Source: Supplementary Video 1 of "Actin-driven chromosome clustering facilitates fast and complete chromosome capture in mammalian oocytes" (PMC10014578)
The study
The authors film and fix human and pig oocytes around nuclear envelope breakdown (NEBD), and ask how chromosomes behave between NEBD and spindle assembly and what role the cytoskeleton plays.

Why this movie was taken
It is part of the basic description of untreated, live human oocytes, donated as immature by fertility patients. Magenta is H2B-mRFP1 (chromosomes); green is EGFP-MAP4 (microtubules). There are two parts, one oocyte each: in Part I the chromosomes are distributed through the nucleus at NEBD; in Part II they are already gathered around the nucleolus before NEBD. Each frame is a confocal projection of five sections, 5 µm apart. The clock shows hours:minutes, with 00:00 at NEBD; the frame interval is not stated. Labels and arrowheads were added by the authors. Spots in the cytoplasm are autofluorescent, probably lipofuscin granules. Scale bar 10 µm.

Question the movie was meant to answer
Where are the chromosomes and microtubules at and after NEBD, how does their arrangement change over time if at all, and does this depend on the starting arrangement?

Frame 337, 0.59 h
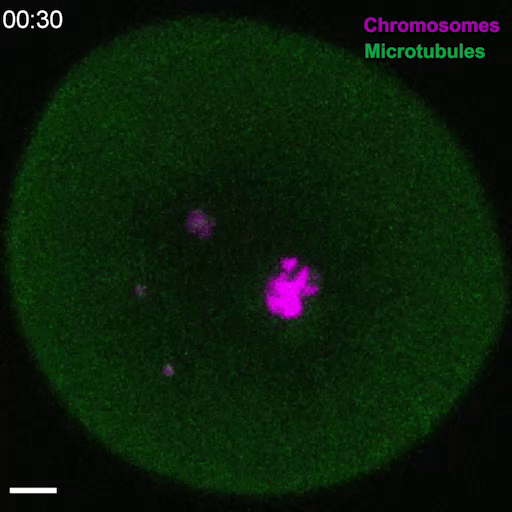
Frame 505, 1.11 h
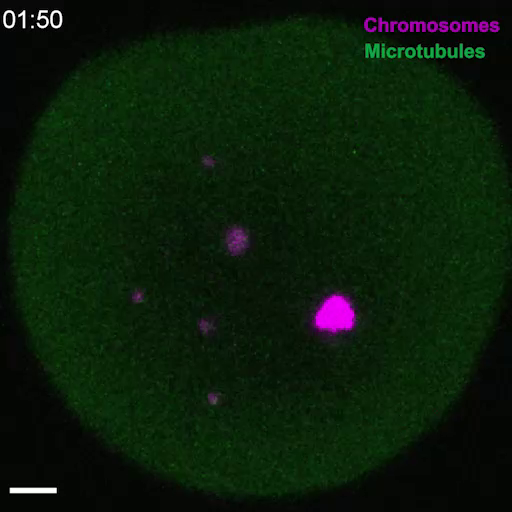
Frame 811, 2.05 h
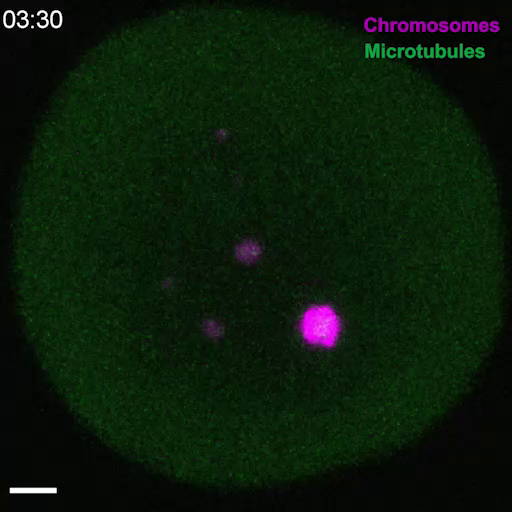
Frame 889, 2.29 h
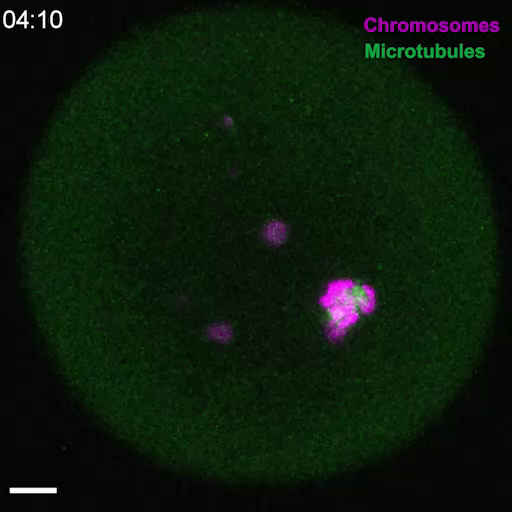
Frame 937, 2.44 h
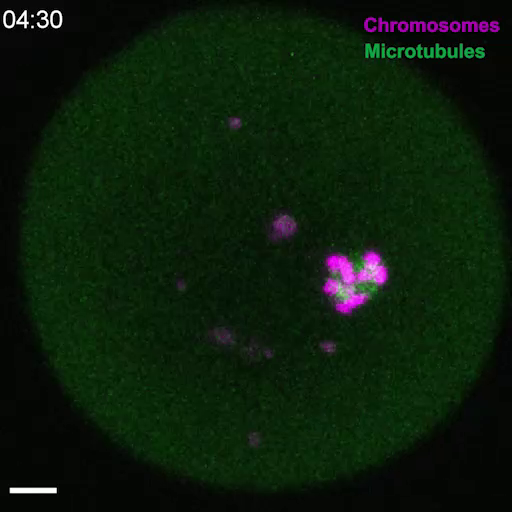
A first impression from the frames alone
Both clusters gather, loosen at about 00:30–01:10, then pack again before any visible spindle. Seen: the first oocyte gathers by 00:20, has bivalents protruding and gaps at 00:30–01:10, and is a dense mass by 01:40–01:50. The second is compact at 00:20–00:30, puts out an arm and a separate body at 00:40, loosens further at 00:50, and has a rounded main mass by 01:30. The notes describe the two loosenings separately and do not compare them; they fall in nearly the same window after NEBD despite different starting layouts. Inference: gathering may have two stages. A fast inward force tied to NEBD would end and let the bivalents relax, and a slower force or surface adhesion would then hold and repack them. Rotation, saturated H2B and having only two oocytes limit confidence.

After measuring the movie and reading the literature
Gathered egg chromosomes loosen briefly, then mostly re-pack
In the two human eggs filmed the chromosome clusters look more open about 30-50 minutes after the nuclear envelope breaks down, but only one of the two was tightly packed beforehand, and the paper already labels its brief detachment and describes two gathering phases.

In human oocytes the chromosomes gather into one cluster after nuclear envelope breakdown and wait hours for a spindle. The first reader saw both oocytes gather, relax together and pack again, and proposed two forces. The deciding tests (3D volume, actin and microtubule probes, timed drugs) cannot be run here, so only the shapes are checked.

The full cycle is complete in 0 of 2 oocytes. The preclustered one loosens from a packed state: projected hull 60-65 µm² at 0:20-0:30, then 98-101 at 0:40-0:50 with an arm and a separate body, and 64-75 by 1:00-1:20. It does not stay packed: an arm persists and the whole opens again at 2:10-3:10. The distributed one is already lobed at 0:20 and first becomes dense at 1:30-1:50. Its hull does rise at 0:20-0:30, by 16-32% at all six thresholds, which favours the reader, but from an unpacked state, while dim material was coming into focus.

Viewpoint changes at both onsets: autofluorescent spots appear or rearrange. Sections 5 µm apart and saturated signal could hide an arm along the optical axis. I think the detachment in the second oocyte is mostly real, because a separate body is visible.

Pig oocytes are an indirect control, with faster spindle onset. None of five gives a clear cycle. Three tighten to 40-70 min and then open as the spindle grows, and a Ran WT oocyte tightens to 70-80 min. The fifth, with RanGTP blocked, has a 20% bump at 50 min (46, 55, 50 µm²), then stays near 48-57 to 250 min and rises to 66 at 280-290 min.

The paper has most of this. Its movie labels the detachment. The mean 3D hull of 32 human oocytes falls and flattens by about 30 min without a visible bump, on a coarse axis; mean speed is slightly positive at 30-50 min and slightly negative at 50-70 min, so some clusters expand. Another human oocyte has protruding bivalents from 0:40 to 2:30. Two forces are its main result, from drug tests in pig: actin to 30 min, microtubules afterwards, with a similar microtubule cage in fixed human oocytes.

What is left as new is a tension dip between the stages. It is not excluded, but one oocyte gives it direct support; I give it 8%. The 32 hull traces, replotted on a fine scale after 20 min, would test it.

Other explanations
(1) Real common relaxation at the hand-over from actin to microtubule loops, about 8%. For: the phase switch is at 30 min; both hulls rise at 0:20-0:40; some oocytes have negative speeds. Against: oocyte 1 not packed beforehand; mean 30-50 min speed positive in 34 human oocytes; human loops are present as early as 30 min; pig actin cables persist to about 60 min; 0 of 5 pig oocytes give a clear cycle.
(2) Mainly optical (roll, 5 µm section spacing, saturation hiding an arm along the view axis), about 17%. For: spot rearrangement and signal change at both onsets. Against: in oocyte 2 a body separate from the cluster is seen at 0:40, and the authors label it as detachment. Not separable further without the z-stack.
(3) Early spindle opening, <3%: no EGFP-MAP4 in the cluster is visible, and onset is marked at 3:20 and 5:00. A thin loop cage may be below detection.

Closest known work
PMC10014578 (source; opened): same two-stage gathering, hull and speed plots, detachment label. Left as new: only the suggestion that a relaxation phase lies between the stages, for which support here is weak. PMC4477045 (Holubcova 2015, the earlier live human study; attempted, not available): unread; the source summarises it as a compact cluster that stays intact until the aster forms. It might describe the loosening. PMC6789129 (human oocyte actin; opened, passages only): spindle actin; no pre-spindle loosening in those passages. PMC11749342 and PMC10504452 (huoMTOC commentaries; opened, passages only): spindle initiation, no loosening and re-packing in those passages. Searches: checks.

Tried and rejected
Summed H2B signal as a check on missing chromatin: limited by saturation. Pig hulls at frames bearing white labels are inflated (30 min in I and II, 20 min in III) and were not used. First Ran measurement failed, no scale bar found; redone with a fallback bar length of 49 px against 48 px seen. Ran WT hulls include a second object, so only the trend was used. Ran T24N at 20-30 min is dim and probably incomplete at its threshold. Lamin and actin movies (Videos 4, 5) were viewed, not measured: the two drugged parts are no control, the DMSO part has a different start, and the actin clustering part was only seen to 35 min. No statistical test was attempted with two oocytes.

